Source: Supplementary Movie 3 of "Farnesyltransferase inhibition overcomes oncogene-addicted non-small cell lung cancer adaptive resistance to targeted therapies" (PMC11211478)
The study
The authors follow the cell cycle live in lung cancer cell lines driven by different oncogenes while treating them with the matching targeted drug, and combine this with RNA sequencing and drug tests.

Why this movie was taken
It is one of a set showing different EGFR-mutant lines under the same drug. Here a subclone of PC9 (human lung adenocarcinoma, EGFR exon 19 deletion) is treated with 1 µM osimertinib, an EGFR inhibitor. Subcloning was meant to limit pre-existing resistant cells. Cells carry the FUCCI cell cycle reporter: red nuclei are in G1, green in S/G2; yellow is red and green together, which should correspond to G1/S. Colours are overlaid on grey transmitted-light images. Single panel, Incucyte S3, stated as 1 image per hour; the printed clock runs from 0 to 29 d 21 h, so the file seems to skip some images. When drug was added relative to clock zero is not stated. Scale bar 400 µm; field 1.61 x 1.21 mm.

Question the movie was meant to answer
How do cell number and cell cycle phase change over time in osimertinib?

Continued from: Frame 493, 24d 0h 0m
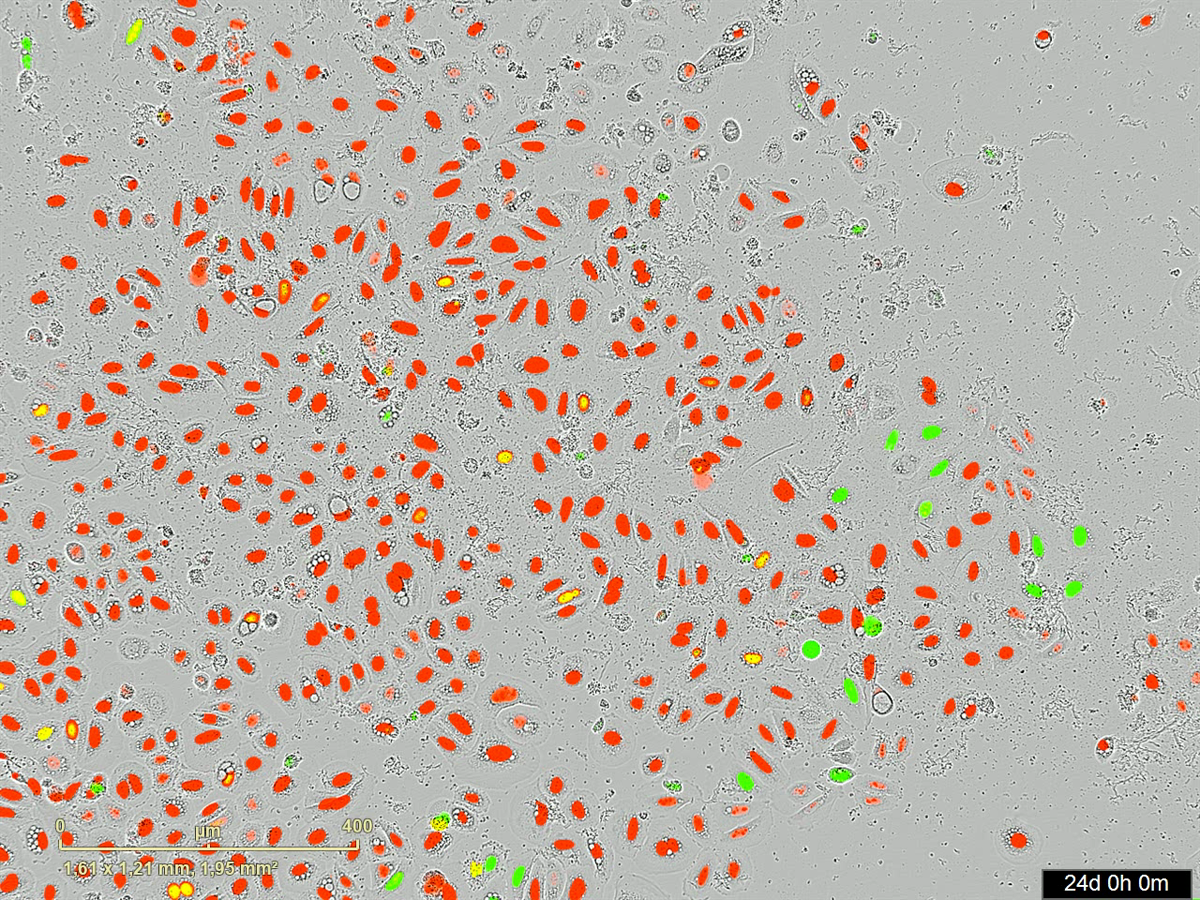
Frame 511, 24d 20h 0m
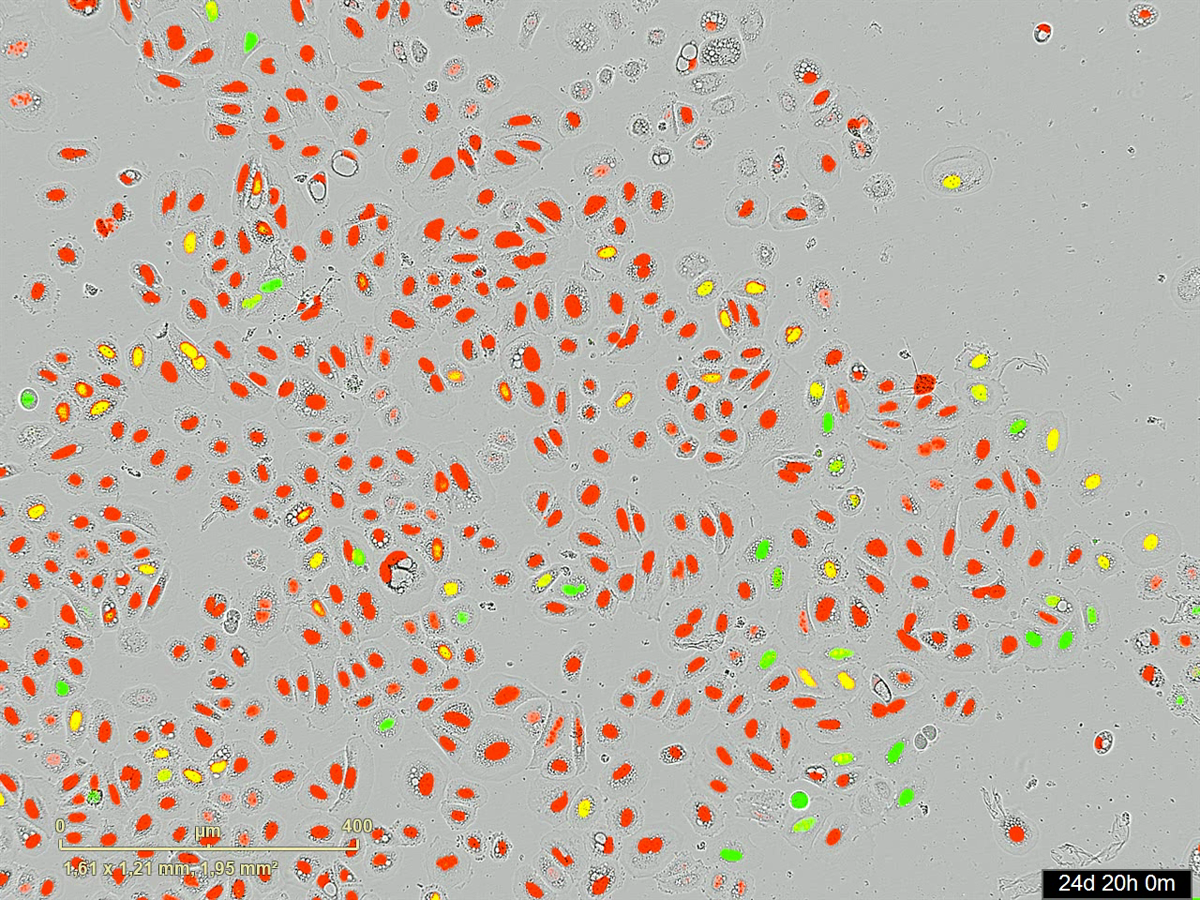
Daughters born around the last note now diverge in how soon they re-enter S phase, so synchrony at the colony's margin is breaking down. Along the lower edge, faint new G1 nuclei became double-positive by about 24d 4h and S/G2 by 8h to 12h, and a geminin-positive cell there has now rounded, probably entering mitosis. At the tip, S/G2 cells were replaced by faint G1 nuclei early on, but the first double-positive nuclei appeared only around 12h to 16h, and many neighbours remain in G1. My 6-10 hour G1 estimate therefore fits only the fast cells. Unequal residual ERK signalling or inherited cyclin D and CDK inhibitors could produce this spread.

Double-positive nuclei have also increased in the interior, and a large, isolated G1 survivor became double-positive by 12h and has stayed so. Debris vanished after 16h, probably a medium change, too late to have triggered these entries. Death continues: a darkened G1 cell near the tip has shrivelled onto thin processes.

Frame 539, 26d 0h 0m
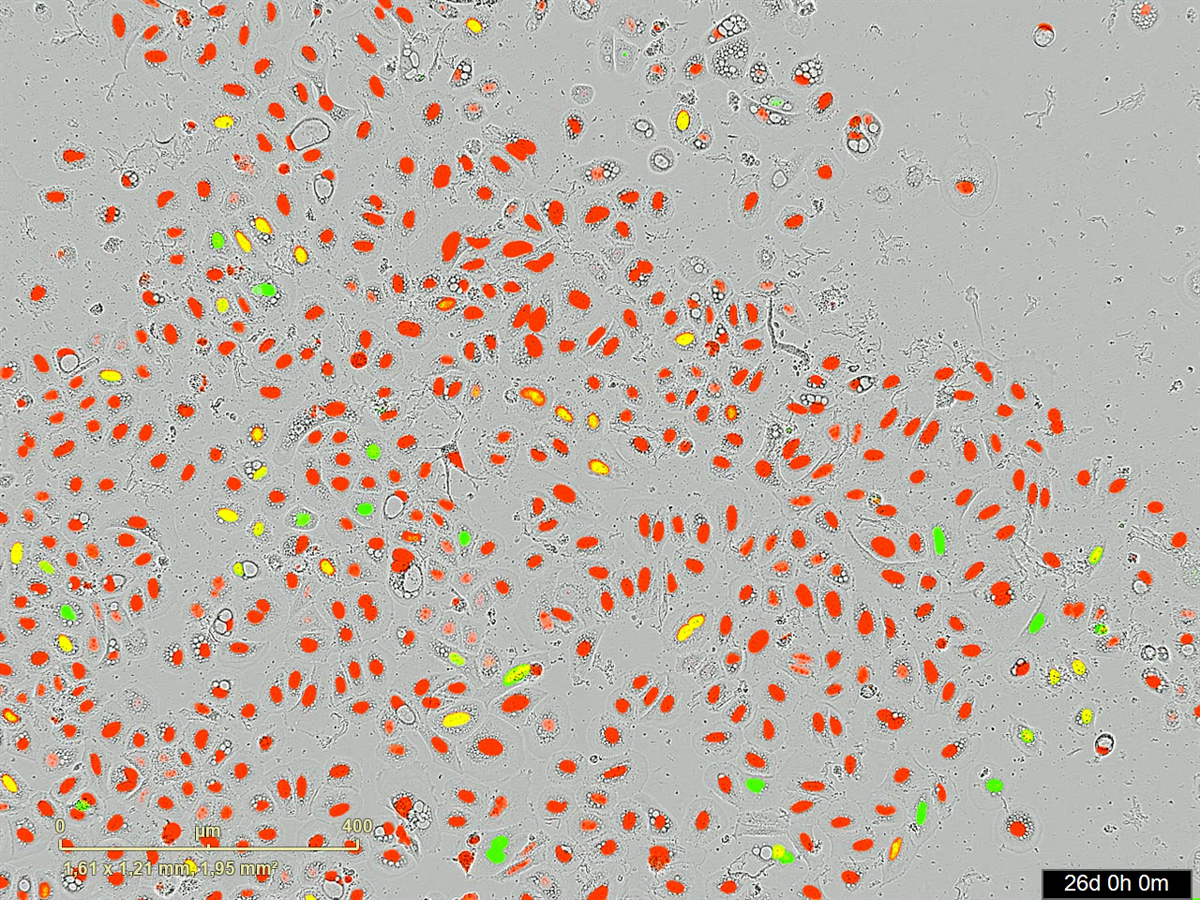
Cells at the colony's margin divide again, but their daughters mostly pause, so slow or variable G1 exit now limits growth there more than division does. Tip cells that were double-positive in the last note were mostly S/G2 by 25d 2h, and faint, clustered G1 nuclei replaced most of them by 25d 10h. Fourteen hours later most of the upper tip remains in G1; only the outermost lower part has regained double-positive and S/G2 nuclei, from about 25d 14h to 18h.

The large, isolated survivor reached S/G2 and rounded up by 25d 6h, yet a single, compact Cdt1-positive cell remains, suggesting failed mitosis or slippage unless a daughter was lost. In the interior, a flat cell pair (or binucleate cell) lost geminin signal gradually by 25d 18h without visible rounding. Premature APC/C-Cdh1 activation could cause this exit from G2, though hours between views could hide a division. A neighbouring G1 pair became double-positive together, while other interior cells retracted into dark spindles and fragments. Entering S phase therefore does not guarantee offspring.

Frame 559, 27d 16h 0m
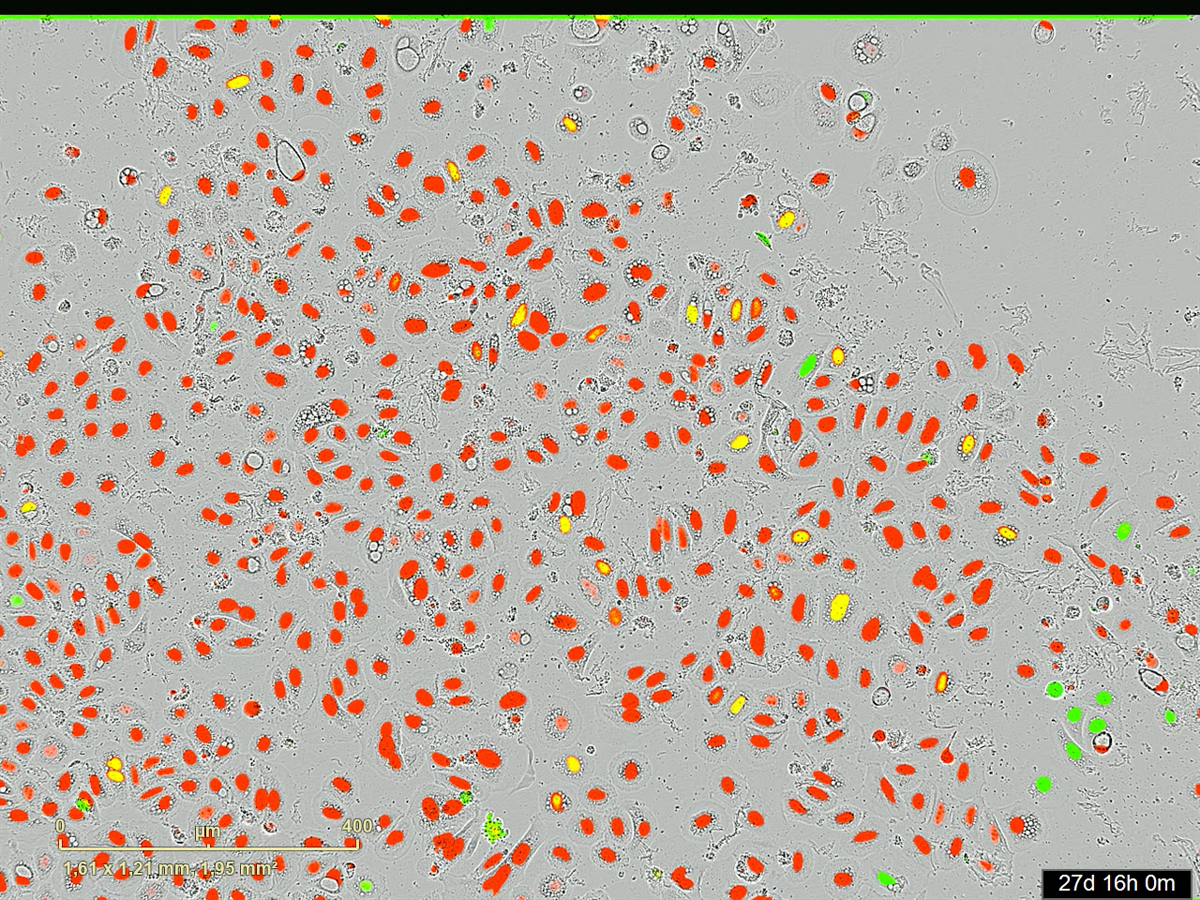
Cell death and prolonged G1 now hold back most of the colony, while proliferation persists in a small group at its outermost lower tip. Double-positive nuclei there became S/G2 by 26d 6h, geminin-positive cells rounded between 10h and 14h, and a new cluster of about eight S/G2 nuclei is present now. This fits division and re-entry by relatives, although nearly a day went unsampled. Most of the upper tip remains in G1, so only part of the lineage keeps cycling quickly, or local signals favour it.

Cycling elsewhere often fails. One geminin-positive cell behind the lower edge rounded at 6h, then apparently left a granular body, suggesting death during mitosis. The interior pair that had entered G1/S stayed double-positive through 14h, but faint G1 nuclei lay there by 18h; a missed division or loss of geminin without mitosis are both possible.

Granular remains have increased, and the vacuolated, mostly unlabelled upper group has largely broken down, reversing its earlier growth. The margin has scarcely advanced, so losses may now roughly offset births.

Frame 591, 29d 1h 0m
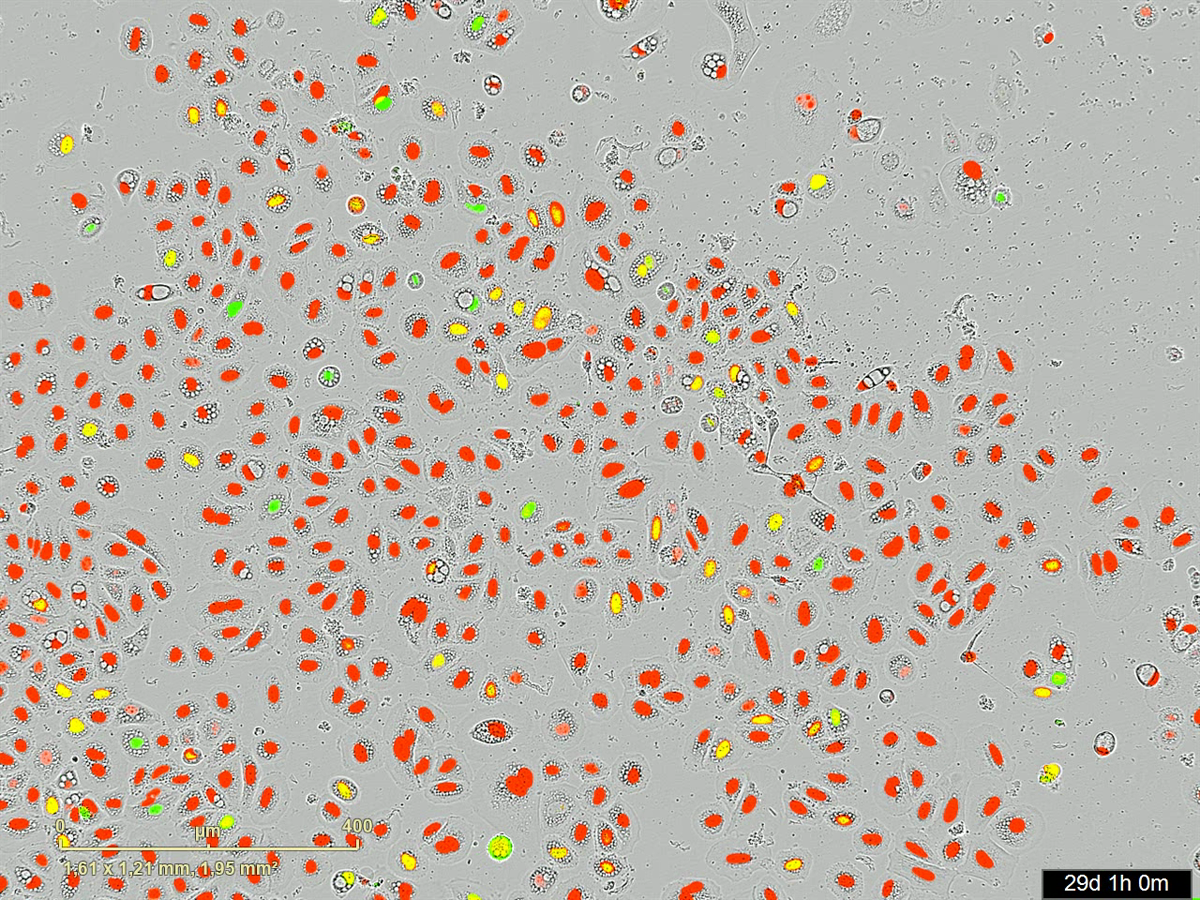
The S/G2 group at the lower tip has failed to expand, leaving the colony without its fastest-growing front. These cells remained S/G2 for at least ten hours, and two had rounded up by 28d 4h, as at mitotic entry. Yet by 28d 8h most had gone, and geminin-positive granular remnants lay there instead of a crop of faint G1 daughters. This favours death around mitosis or faulty G2 exit over successful division, although the hours between views could hide some births. A neighbouring G1 pair had become double-positive, but dying cells can mimic double signal.

Elsewhere, more interior cells are attempting G1/S. Double-positive nuclei rose from roughly 25-30 to 40 by 28d 14h, before a probable medium change cleared debris by 28d 19h, so that change did not initiate the rise; they number nearly 60 now. Passage remains slow: one interior nucleus stayed double-positive for about 17 hours before reaching S/G2.

Most cells remain in G1, and the margin has not advanced. Labelled nuclei fell by several percent at the clearing, so some counted earlier were probably loose or dying. Since clearing, more cells show vacuoles around the nucleus, perhaps endolysosomes swollen by replenished drug, a weak base, or by handling stress.

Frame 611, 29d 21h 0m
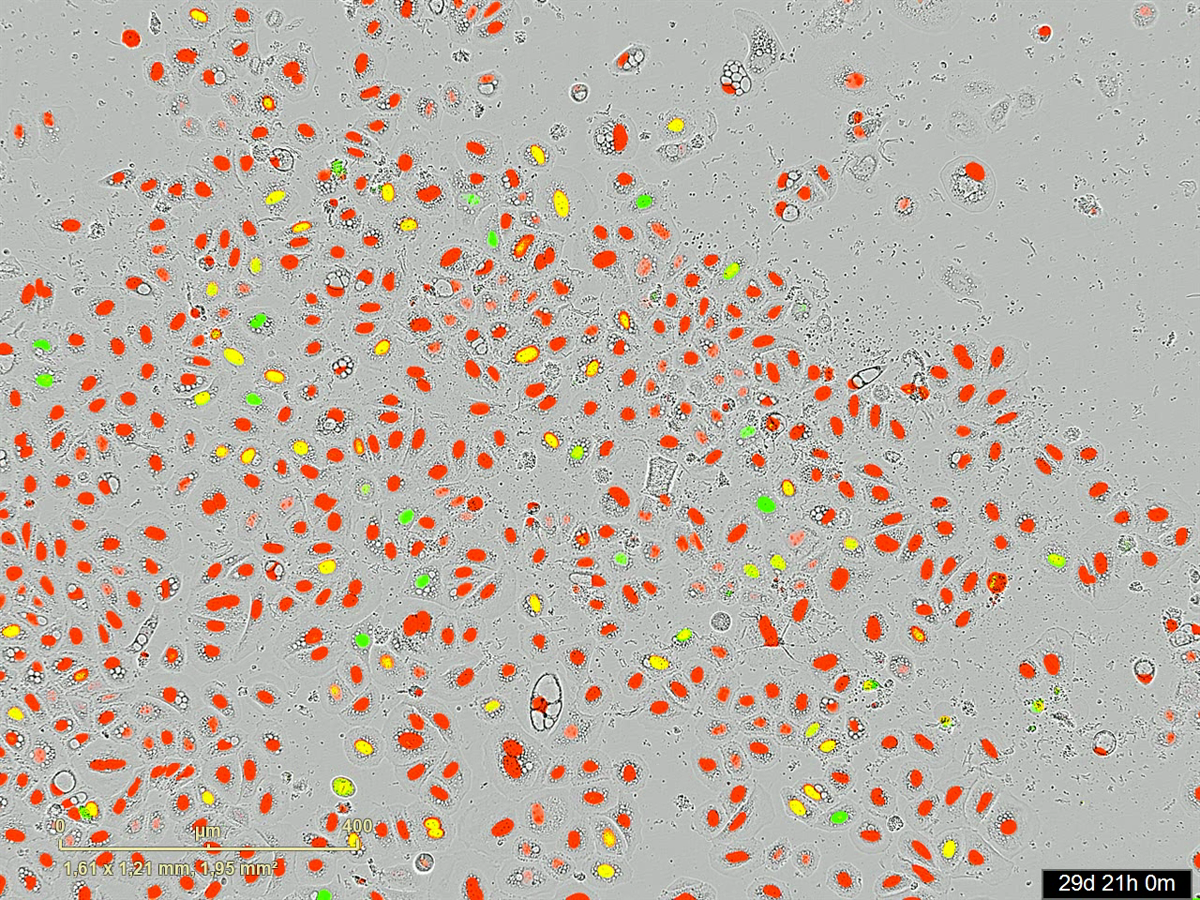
The wave of S-phase entry in the colony's interior now appears to yield offspring, so births slightly outpace losses behind the stalled tip. In two patches, one in the upper interior and one behind the upper outer edge, many double-positive nuclei became S/G2 by about 29d 7h, and numerous faint G1 nuclei lay there from 11h to 15h onward, as expected of new daughters. Labelled nuclei rise only about 5%, to roughly 570, near the number counted before the last medium change, so this is at most a partial resumption of growth.

Other entries remain slow. A vacuolated cell stayed double-positive for over ten hours before reaching S/G2 by 19h, so vacuolation alone does not block this step. Another stayed double-positive for about 20 hours and has now rounded up; mitosis or death could follow. Further G1 cells turned double-positive together from about 15h.

At the lower tip, an S/G2 cell rounded by 15h and has apparently become reporter-speckled fragments, supporting death there. The movie thus ends with most cells in G1 and a persistently cycling minority. Inherited tolerance or bypass signalling remains plausible, but untested here.

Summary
PC9 cells depend on mutant EGFR, whose signalling is known to sustain cyclin D and restrain pro-apoptotic BIM. The reseeded, asynchronous population attached and multiplied about fivefold to near confluence by 1d 23h. Between 1d 21h and 1d 23h spindle-shaped and ruffled cells abruptly became a smooth cobblestone sheet, so osimertinib was probably added then. By 2d 19h G1 nuclei dominated and many cells were shrinking and fragmenting; by 3d 20h apoptosis had dismantled most of the sheet. A medium change probably cleared the dead near 4d, leaving about 500 labelled nuclei; roughly 150, mostly in G1, remained at 7d 9h.

One cluster escaped, with probable divisions from about 5d. Its labelled nuclei rose from about two dozen at 7d 9h to about 70 by 10d 15h, 200 by 15d 21h and 450 by 21d 23h. Margin cells could cycle in about a day, while most interior cells stayed in G1 or crossed G1/S slowly. From about 26d the margin stalled and numbers levelled off near 550-590 as deaths continued, although interior divisions probably occurred by 29d 21h. Scattered survivors mostly dwindled. Rare persisters that re-enter the cycle under continuous osimertinib have been described in PC9 elsewhere (PMC13379369).

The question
Cell number rises before the presumed drug effect (0d to 1d 23h), collapses through 7d 9h, then recovers through one main colony (10d 15h onward) until it plateaus (about 26d to 29d 21h). Phase changes from mixed (0d 0h) to almost entirely G1 (3d 20h, 7d 9h), then to mostly G1 with a persistent cycling minority, shown by S/G2 and double-positive nuclei at 19d 23h, 24d 0h and 29d 21h.

The movie answers the question clearly in direction but only partly in quantity. Drug timing and renewal are unstated, there is no untreated control, many cells lack reporter, medium changes remove cells, some intervals of up to 36 hours are missing, and one field holds one main colony that its border cuts off.

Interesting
1. Neighbouring margin cells entered S phase and divided nearly together (18d 21h to 24d 0h), then diverged (24d 20h to 26d 0h). Relatives may inherit ERK activity or cyclin D levels that fade with generations. The timing is fairly certain, shared ancestry less so. Barcoded lineage tracking with an ERK reporter could separate ancestry from local signals.

2. Some cells stayed double-positive for 10 to 20 hours; some then reached S/G2, and some probably divided. Weak CDK2 activity or replication stress could delay S phase under drug. The delay is moderately certain, its cause a guess. A CDK2 sensor with PCNA imaging and γH2AX staining would test this.

3. Survivors developed large vacuoles, from 7d 9h and again after 28d 19h, yet some vacuolated cells reached S/G2. Osimertinib, a weak base, may swell endolysosomes. The vacuoles are clear, their identity uncertain. LAMP1 staining, bafilomycin, drug washout and EGFR knockdown could separate lysosomal trapping from loss of EGFR signalling.

